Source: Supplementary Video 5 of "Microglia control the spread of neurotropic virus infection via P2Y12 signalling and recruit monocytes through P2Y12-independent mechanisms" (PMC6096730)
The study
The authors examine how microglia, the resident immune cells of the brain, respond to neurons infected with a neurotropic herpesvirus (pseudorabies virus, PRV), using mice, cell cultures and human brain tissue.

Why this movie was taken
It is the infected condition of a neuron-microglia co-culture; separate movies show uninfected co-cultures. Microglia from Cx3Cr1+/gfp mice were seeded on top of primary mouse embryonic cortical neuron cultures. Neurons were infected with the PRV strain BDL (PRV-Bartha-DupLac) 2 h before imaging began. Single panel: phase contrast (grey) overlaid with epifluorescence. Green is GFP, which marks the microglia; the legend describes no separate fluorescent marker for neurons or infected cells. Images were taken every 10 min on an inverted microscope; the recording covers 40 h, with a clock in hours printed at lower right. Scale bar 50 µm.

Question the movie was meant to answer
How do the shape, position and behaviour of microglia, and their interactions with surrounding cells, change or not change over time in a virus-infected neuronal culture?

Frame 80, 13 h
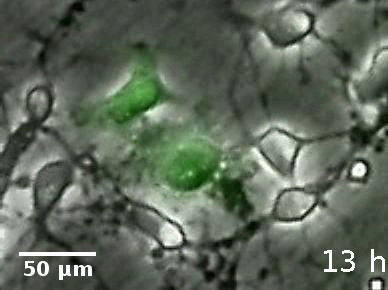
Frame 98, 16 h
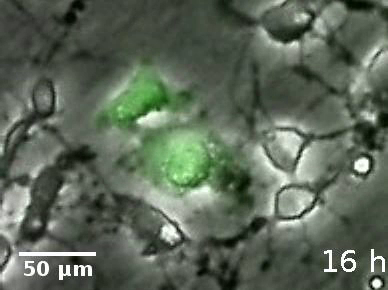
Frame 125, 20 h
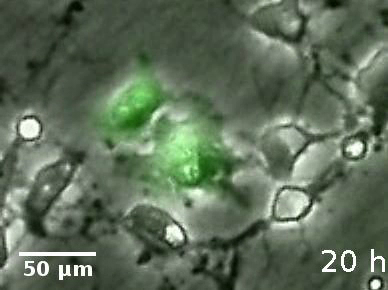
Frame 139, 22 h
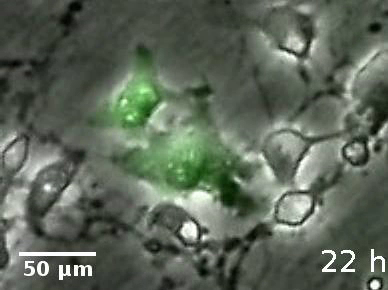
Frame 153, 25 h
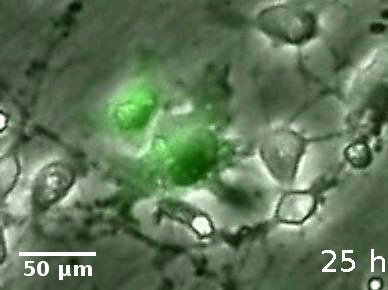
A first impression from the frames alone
A dying neuron is left for about 14 h, touched repeatedly, then removed in one short lunge. Seen: the neuron swells and blebs at 13-15 h, becomes a smooth oval by 20 h, and is touched by GFP-positive processes at about 22 and 24 h. It shrivels by 25-26 h and is gone after the microglion body covers the site at 27 h and withdraws. The microglion sat within reach throughout. Inference: a late 'eat-me' signal, loss of a protective signal, or shrinkage to a size the cell can swallow may set the timing, rather than detection of damage. Infection of this neuron is not marked, and internalisation is not proven.

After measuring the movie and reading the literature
A dead neuron waits hours before being eaten
In one infected culture, one neuron that collapsed at about 13 hours showed no detectable contact from the immune cell beside it for about nine hours, was then touched briefly several times over five hours while it became smaller, and its last bright remnant disappeared under the immune cell at 27 hours.

The first reader saw a neuron die beside a microglion, wait about 14 h and go in one lunge, and proposed that a late signal or size limit sets the time. The wait is real in this one neuron (n = 1); the single lunge is not the whole event; the cause cannot be told from the movie, which carries no marker of death, infection, surface signal or depth.

The neuron changes abruptly between 12.8 and 13.2 h, blebs, and settles as an oval. A contact measure finds green over it in 0 of 74 frames up to 22 h and in 9 of 30 frames from 22.2 to 27.0 h. Lamella too dim to pass the threshold cannot be excluded. The oval looks thinner after 24 h, and its bright cap is covered and gone within frames 162-164. Thinning was not measured, and the shape changes somewhat before contact. Bright bodies then fill the microglion, which favours uptake, although granules were there earlier.

Two measurements go against the idea that a cell constantly within reach held back. The microglion loses 29% of its GFP area between 6 and 18 h and its edge withdraws by about 7-9 µm, and both recover at about 20 h, just before contact. The corpse also begins to move at about 20.5 h, while the reference cells shift in y over the same hours. Reach, loosening and surface chemistry may therefore all change together.

Nor is there a fixed delay. Of four uptakes seen in the movies opened, two came after 8 h or more and two within 1-2 h; three of the four are in astroglial cultures and one is by P2X7-/- microglia. A second neuron in this movie shrinks and is not eaten by 40 h.

Slow clearance with unproductive contacts is the most economical reading (about 45%), followed by reach or chance (25%), a late signal (20%) and displacement without uptake (10%). The source paper reports phagocytosis here, but Fig. 3a jumps from 20 to 30 h and no latency appears in the passages and legends read. The nearest opened paper already shows that about 40% of microglial cups on apoptotic neurons abort; abrupt loss of long-injured neurons and clearance over hours are also in print. What is left is the timing of one event at an MOI of about 0.17, where this neuron may not even have been infected.

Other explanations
1. Reach or chance (about 25%): the microglion thickened and drew back from about 9 to 18 h and spread again at about 20 h, shortly before contact. For: area -29% and edge withdrawn 7-9 µm, then recovery; delays vary from 1-2 h to 14 h; another shrunken neuron is not eaten by 40 h. Against: the cell stayed within about 15-27 µm for hours, and brief contacts at 22-24 h did not end in uptake.
2. Late chemical change on the corpse, the first reader's idea (about 20%): for, contacts cluster late; against, no reporter of any kind, and reach and corpse movement change at the same time.
3. Corpse displaced or floated off under the microglion and not eaten (about 10%): for, a rounded cell at left leaves its place at about 23 h without a microglion near, and there is no depth information; against, the remnant moves towards the microglion in green contact.
4. Size limit: not separable; size was not measured.
5. Artefact: cannot produce the disappearance, but GFP-poor lamella below the 3 SD limit could have touched the corpse during the 'contact-free' hours.

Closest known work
Nearest: PMC9674339 (opened). Zebrafish microglia form about 10 phagocytic cups per hour on apoptotic neurons and about 40% are aborted; uptake is limited by centrosome movement. Same: contact without uptake. Differs: in vivo, faster, no infection.
PMC3398896 (opened): mouse slices after NMDA; injured neurons persist, and one loses its signal between frames 20 min apart once surrounded. Same: late and abrupt final loss. Differs: microglia have to migrate in.
PMC4553390 (opened): ablated zebrafish neurons, phosphatidylserine within minutes, clearance on average 251 min (n = 4). Same: clearance over hours. Differs: prompt response.
PMC6096730 (source, opened): phagocytosis in this movie, no timing.
PMC6396166, PMC4047901 (abstracts only): recognition of necrotic and late apoptotic cells.
Left as new: only the timing of one event in a PRV-exposed neuron-microglia culture.

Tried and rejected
First cap tracker locked on the halo beside the microglion and was replaced. The GFP-peak-to-cap distance in a check ran into the crop limit and is not used. I first dismissed microglial withdrawal; on rechecking a check from its 6 h peak it is 29%, so it is now a rival. I first wrote that the oval thinned on the microglial side; that was not measured and is withdrawn. I first gave wild-type delay as 8-12 h; the second cell of MOESM11 was taken in about 1-2 h. Drift: x of the reference cells mostly within 4 px, y up to 8 px. Not run for lack of calls: corpse area over time, and a drift correction with more reference cells. Literature on detachment before engulfment: no match in one search.

